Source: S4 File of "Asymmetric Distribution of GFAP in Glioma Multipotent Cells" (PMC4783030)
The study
The authors grow multipotent cells from human glioblastoma, a brain tumour, and examine GFAP in dividing cells by antibody staining of fixed cells and by live imaging.

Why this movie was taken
It is one of several live recordings made to follow GFAP through mitosis without relying on antibodies. The cells are mGb4, a clonal line from a patient's glioblastoma, on poly-D-lysine/laminin-coated glass, imaged from about 48 h after transfection. Green is human GFAP fused to EGFP (probably the alpha isoform, construct hGFAPα-EGFP-N3; the caption does not say which). Red is H2B-mCherry, which marks chromatin and nuclei. Single panel, confocal time-lapse, 40x oil objective; z-planes 0.5–1 µm apart are described as merged into one projection. The printed clock runs from 0 to about 2 h 27 min over 30 frames, roughly 5 min apart if evenly spaced. Scale bar 10 µm. Unfused EGFP was filmed separately as a control.

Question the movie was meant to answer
Where is GFAP-EGFP in a living cell as it goes through mitosis, and how much of it is found in each daughter cell?

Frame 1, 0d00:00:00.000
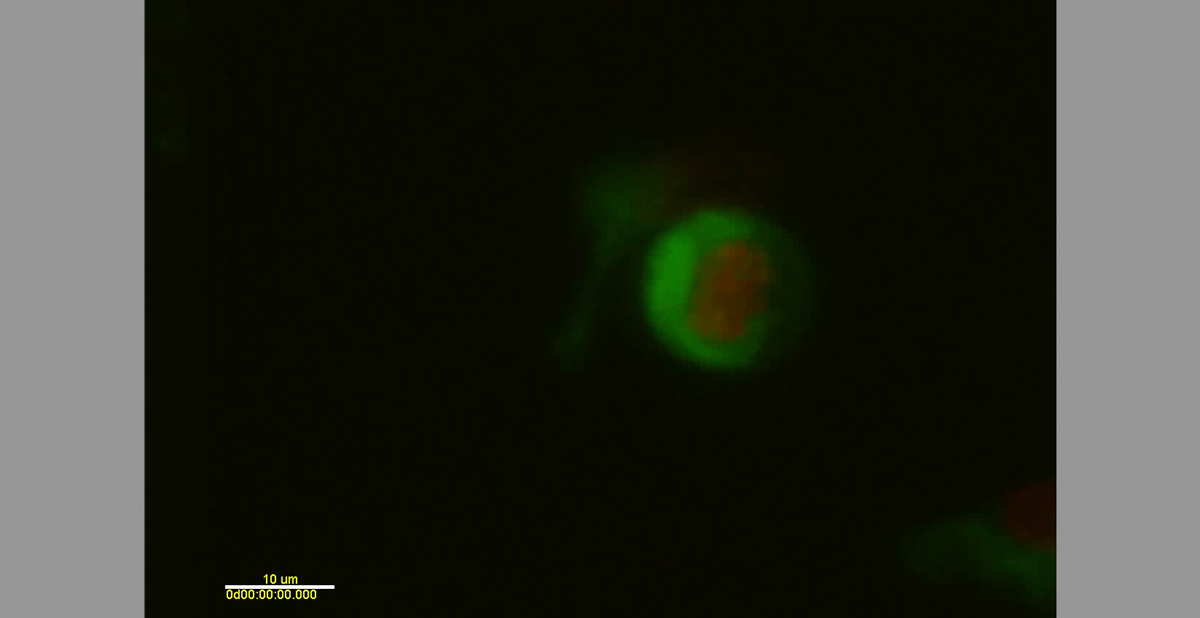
GFAP is the astrocyte-type intermediate filament protein. Its rod-shaped subunits pair and bundle into tough filaments that normally cage the nucleus and run out into the cell's processes. A dividing cell must rearrange that network. Mitotic kinases phosphorylate the head domains of intermediate filament proteins and promote their disassembly, notably at the cleavage furrow; Cdk1, Aurora B and Rho-kinase do this to vimentin (PMC10506380) and are thought to act on GFAP too. Filaments need not all dissolve: in U-251 astrocytoma cells GFAP filaments move to the cell periphery in mitosis (PMC6744490). Filaments that stay intact could be inherited unequally, so the movie asks where GFAP-EGFP sits during mitosis and how much each daughter receives. Because the fusion is overexpressed and the tag may hinder assembly, its distribution need not match that of native GFAP.

The central glioblastoma cell is already in mitosis. It has rounded to about 16 µm, and its H2B-marked chromatin is one compact, lumpy block about 10 by 6-8 µm without a smooth nuclear outline. A block this broad fits prometaphase, a tilted metaphase plate or the very start of anaphase, and a single frame cannot separate these. GFAP-EGFP is already polarised, forming a thick crescent on one side of the chromatin and thinning to a faint rim on the other. No separate filaments are resolved, so the crescent could be packed filaments, aggregates or soluble protein. Off-centre chromatin may displace some cytoplasm, but the opposite cytoplasm is also much dimmer. Dimmer neighbours, one with a thin process, appear to be in interphase.

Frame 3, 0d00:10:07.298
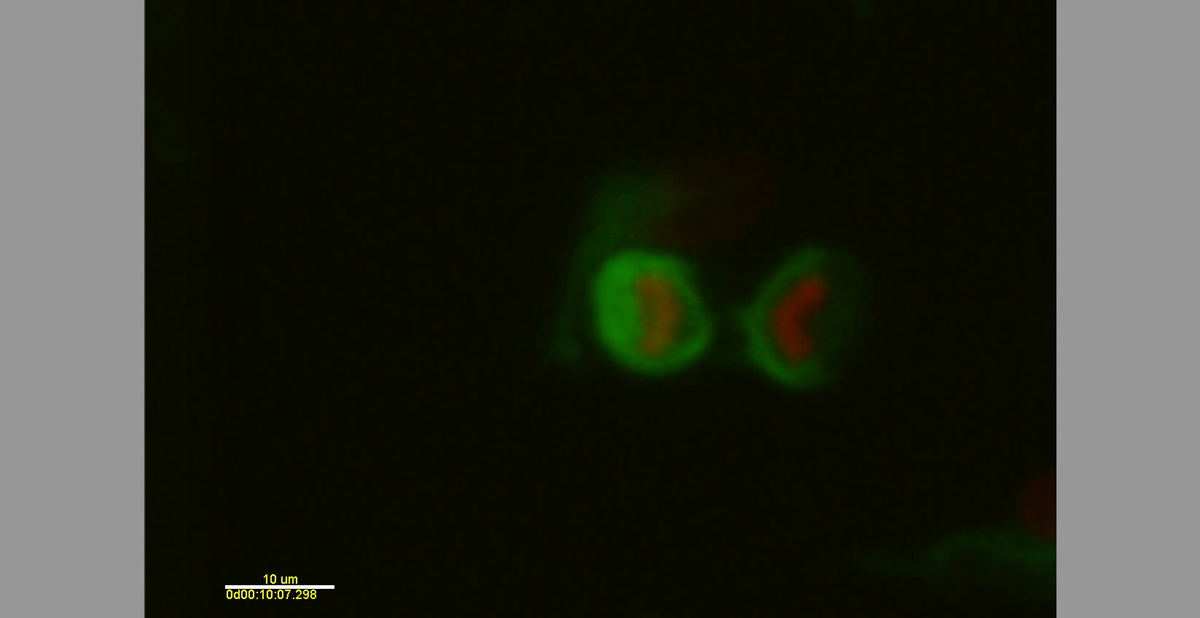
The cell has gone through anaphase and furrowing in about ten minutes and has divided GFAP-EGFP unequally, with roughly 70% of the displayed signal in one daughter. By five minutes the sister chromatin plates were about 11 µm apart and the waist was narrowing, a pace that places the first frame at about metaphase or anaphase onset. Now two rounded daughters hold still-condensed, curved chromatin, so this is probably telophase; any remaining bridge is not resolved.

The GFAP crescent sat at one spindle pole, so the cleavage plane left most of it in one daughter. The rest extended as cortical bands through the furrow, and their far ends now form a thin rim on the other daughter's sister-facing side, leaving its outer pole dim. Freely soluble protein should even out across the cytoplasm within minutes; unfused EGFP, in the separately filmed control, fills the dividing cell and splits about evenly. The persistent pattern therefore favours filaments or aggregates that the furrow divided. H2B segregates about evenly, unlike GFAP.

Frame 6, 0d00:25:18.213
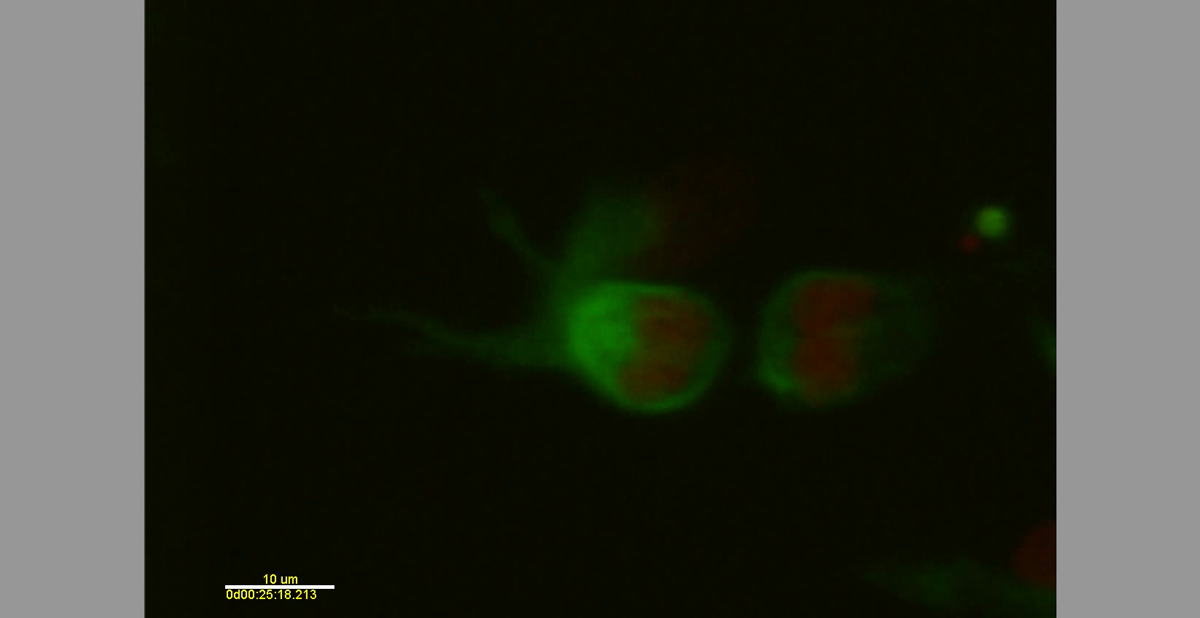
Both daughters are leaving mitosis and rebuilding interphase nuclei, but the unequal share of GFAP-EGFP persists. The H2B-marked chromatin has widened from bars about 4 µm across to lobed nuclei nearly twice as wide and has dimmed, as expected when chromosomes decondense and nuclear envelopes re-form and import protein (the envelope is not labelled). The nuclei remain indented, most clearly on the outer side of the GFAP-poor daughter, probably where the spindle pole sat.

In the GFAP-rich daughter, the dense mass stays between the nucleus and outer pole, with a rim around the rest of the cell. Its sister keeps mainly a sister-facing rim and a basal-looking patch at one corner, so fifteen minutes have not evened out the distribution within either cell. That strengthens the case for poorly mobile assemblies, though filaments and aggregates remain indistinguishable.

From about 20 minutes, thin GFAP-containing processes appear beside the rich daughter, reaching some 20 µm. They may mark its respreading, but could belong to the overlapping neighbour.

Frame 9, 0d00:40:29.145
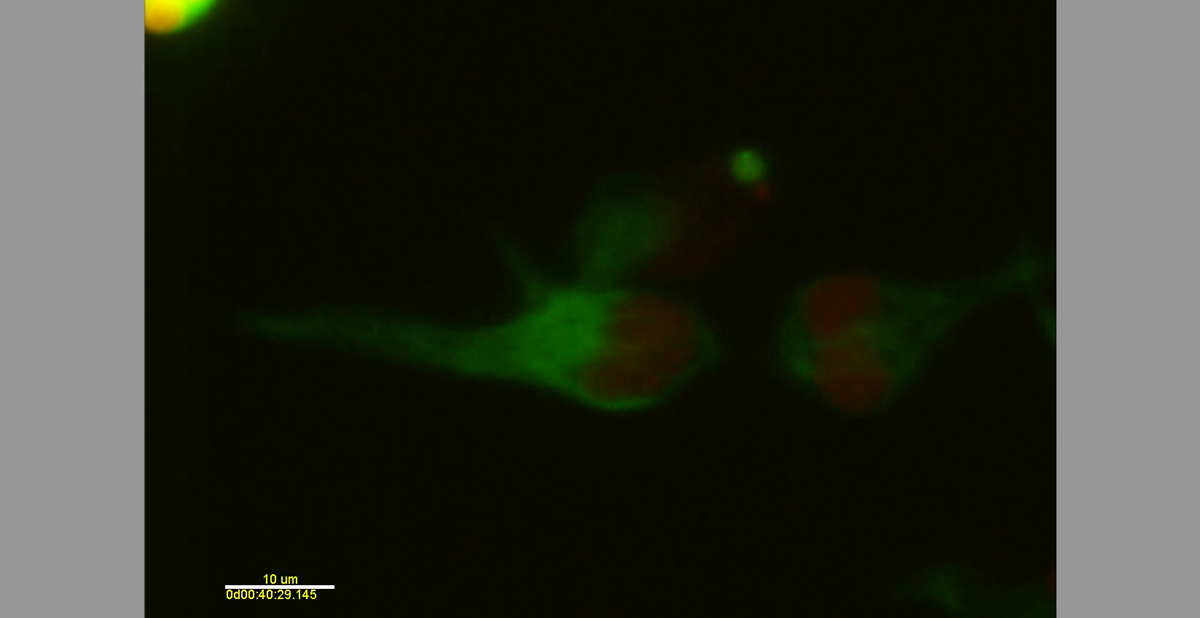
Both daughters are respreading in opposite directions, and GFAP-EGFP is being remodelled along with their shape. The rich daughter's outer process thickens and its tip advances about 10 µm in 15 minutes. The dense GFAP mass loosens into a faintly streaked wedge that runs continuously into this process, so I now assign the process to this cell rather than to its neighbour. A lower cortical band persists, and a short GFAP spur runs from the wedge across the middle of the nucleus.

The GFAP-poor daughter is drawn into a tapering outer process, and its once-dim outer cytoplasm now carries a GFAP network-like haze while the sister-facing rim and corner patch fade. GFAP assemblies are therefore not fixed in place. Probably, falling mitotic phosphorylation permits reassembly while microtubule motors carry filaments outward, though cell flattening also redistributes signal.

H2B-marked nuclei are smoother, but the poor daughter's is still deeply two-lobed, perhaps moulded by its centrosomal region. GFAP spreads within each daughter, yet the rich one remains clearly brighter, so the inherited inequality survives.

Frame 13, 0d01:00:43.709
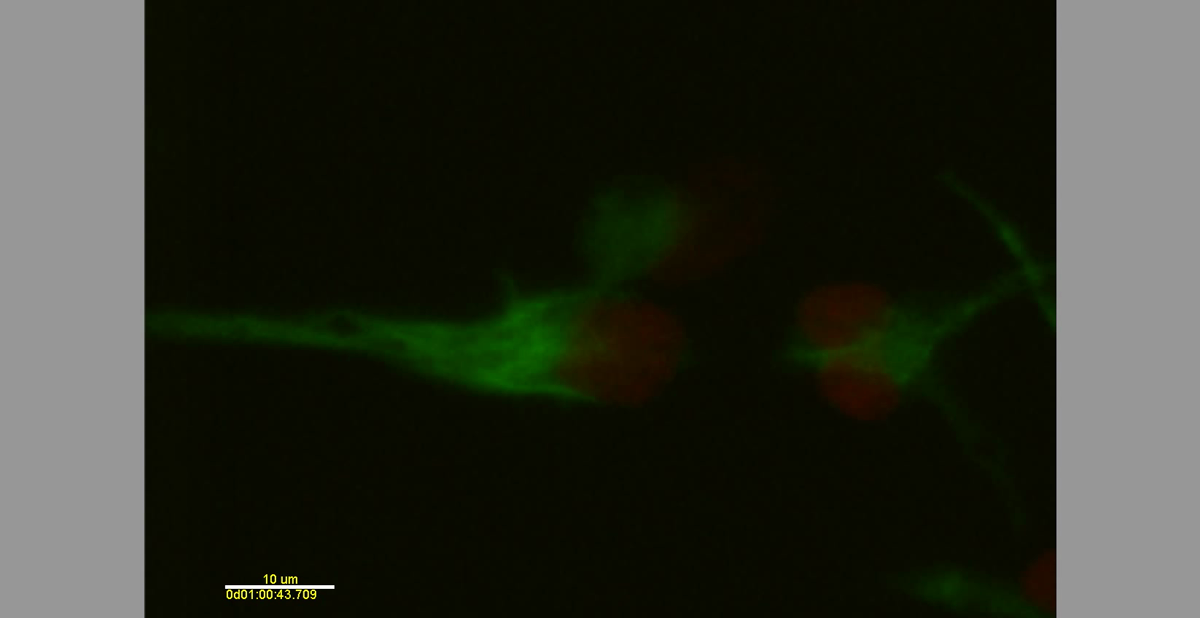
The GFAP-rich daughter is building a polarised interphase filament network. Its outer process advances at least 8 µm and leaves the field, and the wedge beside its nucleus resolves into distinct streaks that converge into the process. These look like filament bundles, so an aggregate-only explanation for GFAP-EGFP here is now unlikely. The sister-facing rim fades and the lower band retracts, leaving the smoother, rounder nucleus at the rear. Microtubule motors and actin flow probably haul and align the bundles as the cell elongates. Small GFAP-free bodies appear where the process meets the wedge.

The GFAP-poor daughter gathers its weaker signal into a patch outside the nucleus, with a strand through the deep nuclear cleft. From about 50 minutes it sends out a second, faint process. Its two chromatin lobes stay rounded, but H2B continues across the waist at about 70% of the lobes' intensity, so this is probably one constricted nucleus.

The gap between sisters widens from about 4 to 7 µm. Faint GFAP points face each other across it, perhaps bridge remnants, but abscission cannot be judged. As the rich daughter's GFAP moves out into its process, signal close to the two nuclei becomes similar, yet its whole-cell share stays near three-quarters, so remodelling within each cell has not erased the unequal inheritance.

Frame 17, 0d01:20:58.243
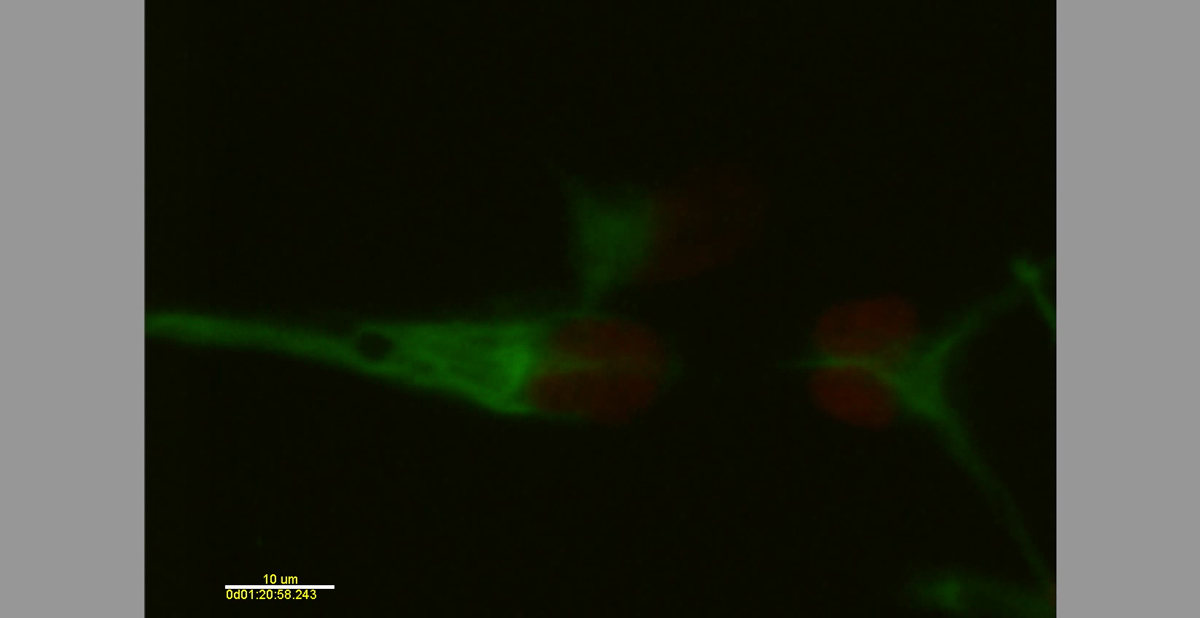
Both daughters now consolidate GFAP-EGFP into aligned bundles. In the GFAP-poor daughter the diffuse patch condenses into a sharp fork: one strand runs through the nuclear cleft and splits into the two outer processes, the second now brighter and longer. Even the smaller share therefore seems able to build a network, probably by reassembly and bundling of inherited protein.

In the GFAP-rich daughter the wedge straightens and loses its side spike as the nucleus moves about 2 µm toward the leading process. Bundles bow around a round, GFAP-free body that has swollen to about 3 µm wide, perhaps a vacuole, and drifts toward the nucleus. The GFAP spur over this nucleus sharpens and lengthens into a strand. H2B does not dim along it, unlike in the sister's cleft, so the strand probably runs over or under a nearly smooth nucleus rather than through a groove.

Both strands lie along the old division axis and end in facing points, as a bridge remnant might, though no connection is visible. The brightness difference persists. A neighbour's process retracts about 11 µm.

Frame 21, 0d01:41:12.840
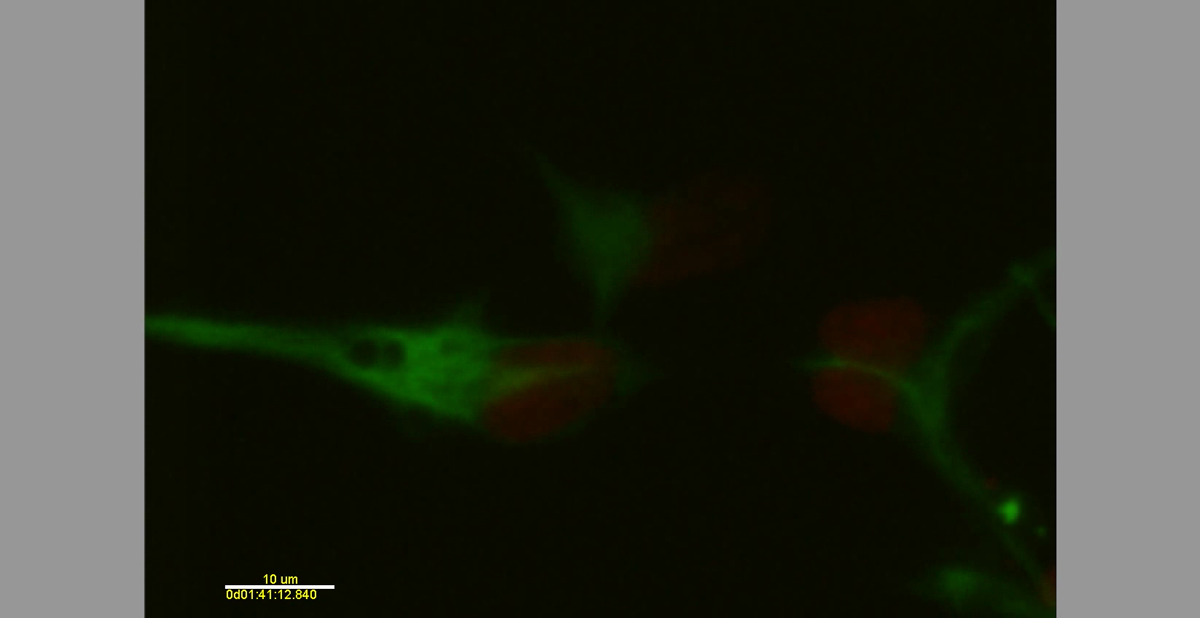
The GFAP-rich daughter is pulling its nucleus toward the leading process, as a migrating cell might. The H2B-marked nucleus advances about 5 µm, mostly in a ten-minute push, and tilts. The wedge ahead shortens, and its bundles become a denser, more tangled mesh that regrows a side spike. Brighter GFAP-EGFP here probably reflects compaction more than new protein. Microtubule motors or actomyosin could drive the move; GFAP's own role is untested here.

A second round, GFAP-free body arrives from the process side and settles against the first, consistent with vacuoles carried inward. Filaments bow around both.

The GFAP-poor daughter's nucleus barely moves, while its fork opens into a curved band joining both outer processes, still linked to the cleft strand. A bright spot appears over one process only now, and nothing ties it to this cell.

The facing GFAP points separate from about 9 to 13 µm, mainly through the rich daughter's movement; no connection is visible. The unequal share persists.

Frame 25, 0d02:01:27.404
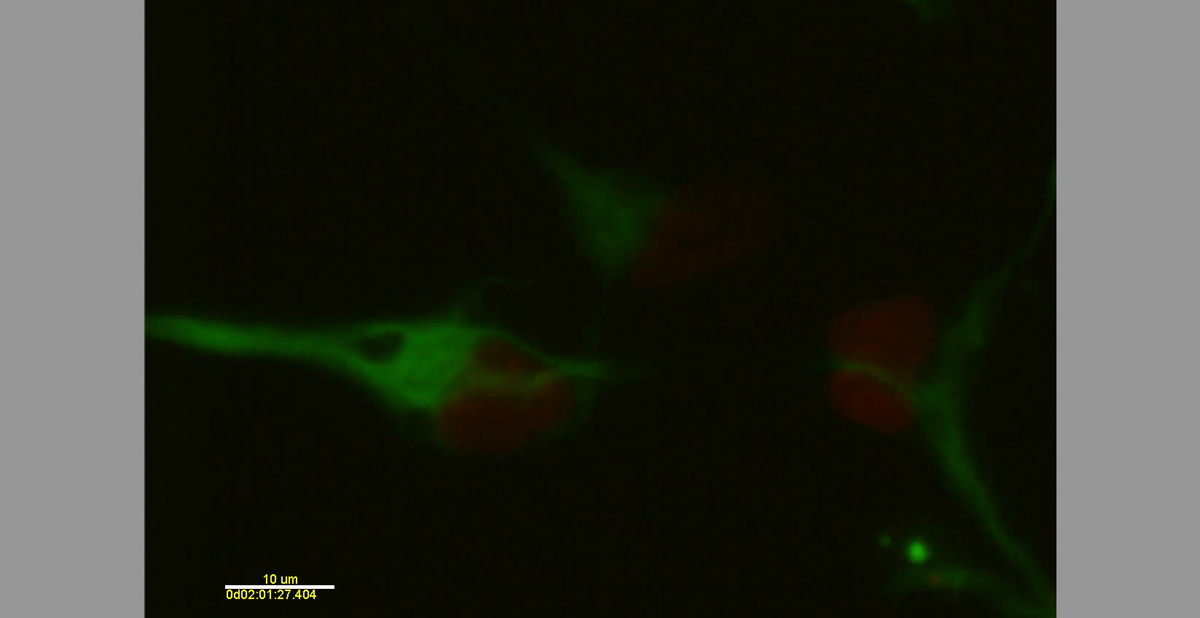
The GFAP-rich daughter keeps moving its nucleus toward the leading process, now as a steady glide of about 4 µm in 20 minutes, while its rear GFAP tip barely shifts. A strand along the nuclear margin and the strand across the nucleus join behind it into a distinct trailing tail. GFAP-EGFP bundles therefore seem to stay anchored at the rear while the nucleus slides between them, as in a migrating cell. The nuclear outline now shows a shallow notch between unequal lobes where the strands meet, perhaps pressed by these bundles or left from mitotic exit. The GFAP septum between the two GFAP-free bodies disappears, so the vacuoles may have fused, or filaments simply slipped away.

The GFAP-poor daughter straightens its curved band and shifts GFAP into a thicker lower process as the upper one thins; the cleft strand persists. The bright spot that lay over its process moves about 9 µm clear of it, so it probably belongs to a neighbour or is cell debris.

The unequal GFAP share remains two hours after division.

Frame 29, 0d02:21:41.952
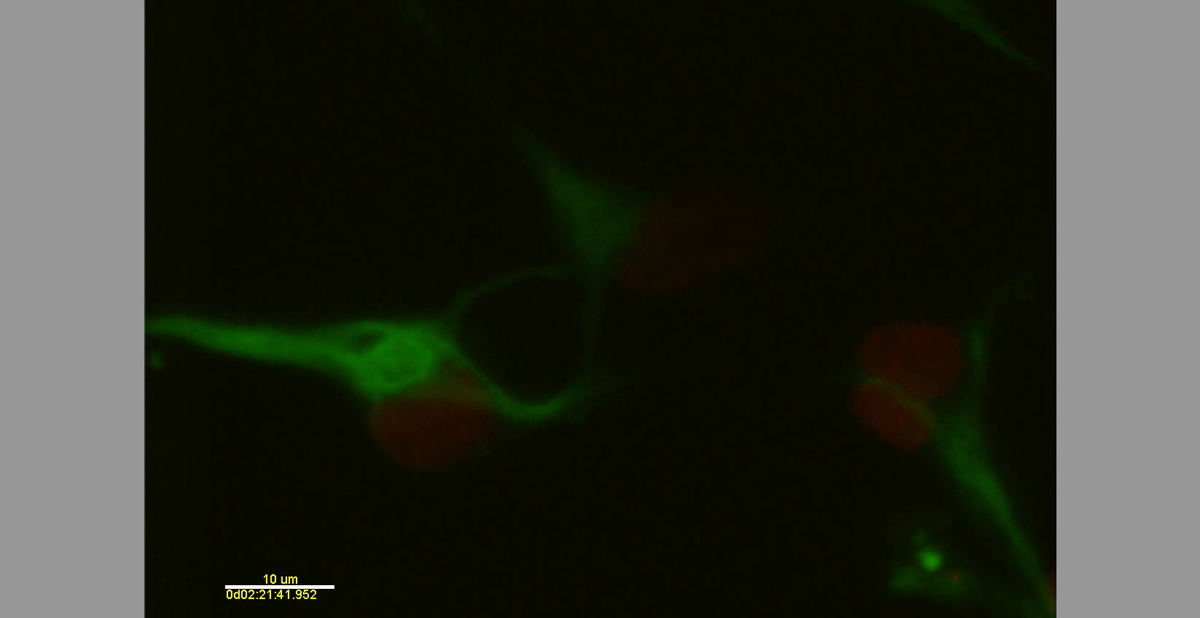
The GFAP-rich daughter's nucleus slides out from between its filament strands and comes to lie beside the mesh instead of behind it. It moves about 6 µm toward the leading process, mostly in the last ten minutes, while the mesh itself advances only about 3 µm, so the nucleus overtakes its own filaments. Its smaller lobe does not disappear: it narrows into a dim, tapered projection between the mesh and the tail, and the outline is no smoother overall. Bundles could be squeezing or holding this part of a deformable nucleus, although rotation could also make the lobe look smaller. The freed strands merge into one bowed tail, and GFAP bundles ahead curl into a tight swirl.

The side spike lengthens into an arc toward the neighbouring cell. Together with the tail and the neighbour's thin process, it rings a GFAP-free area about 11 µm wide, perhaps an open gap or an unlabelled cell; contact is not established.

The GFAP-poor daughter's upper process thins and seems to pull back as GFAP concentrates in the lower one, and its nucleus shifts outward about 3 µm. The cleft strand stays between its lobes. The sisters keep separating, and their unequal GFAP-EGFP share persists.

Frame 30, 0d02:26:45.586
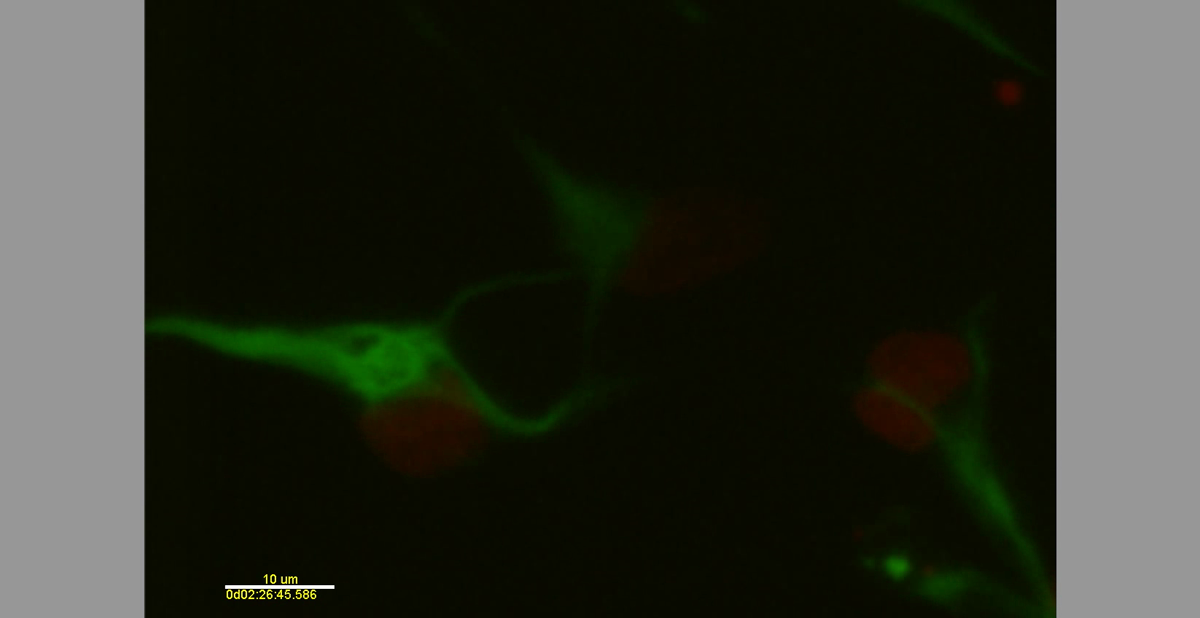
The GFAP-rich daughter slows its nucleus further: it shifts only about 1 µm in five minutes, obliquely and still partly toward the leading process, and the mesh advances with it by about as much. One short interval cannot show whether the push has ended. The swirl keeps its form, while the tail bows slightly further and the side spike thickens and straightens toward the neighbour. The bundles therefore look like continuous, flexible cables under changing load. The neighbour's thin process dims along its far half but still reaches faintly toward the tail, so the ring around the GFAP-free area is weaker on that side rather than clearly open. The small nuclear lobe remains, dim, between mesh and tail.

The GFAP-poor daughter withdraws its upper process by about 3 µm and keeps GFAP in the lower one, probably settling on one main axis.

About 2 h 20 min after division, GFAP-EGFP is still clearly unequal between the sisters, although both have built networks. This is one division of a tagged, overexpressed protein, so it shows that asymmetric inheritance can occur, not how often or what it does to cell fate.

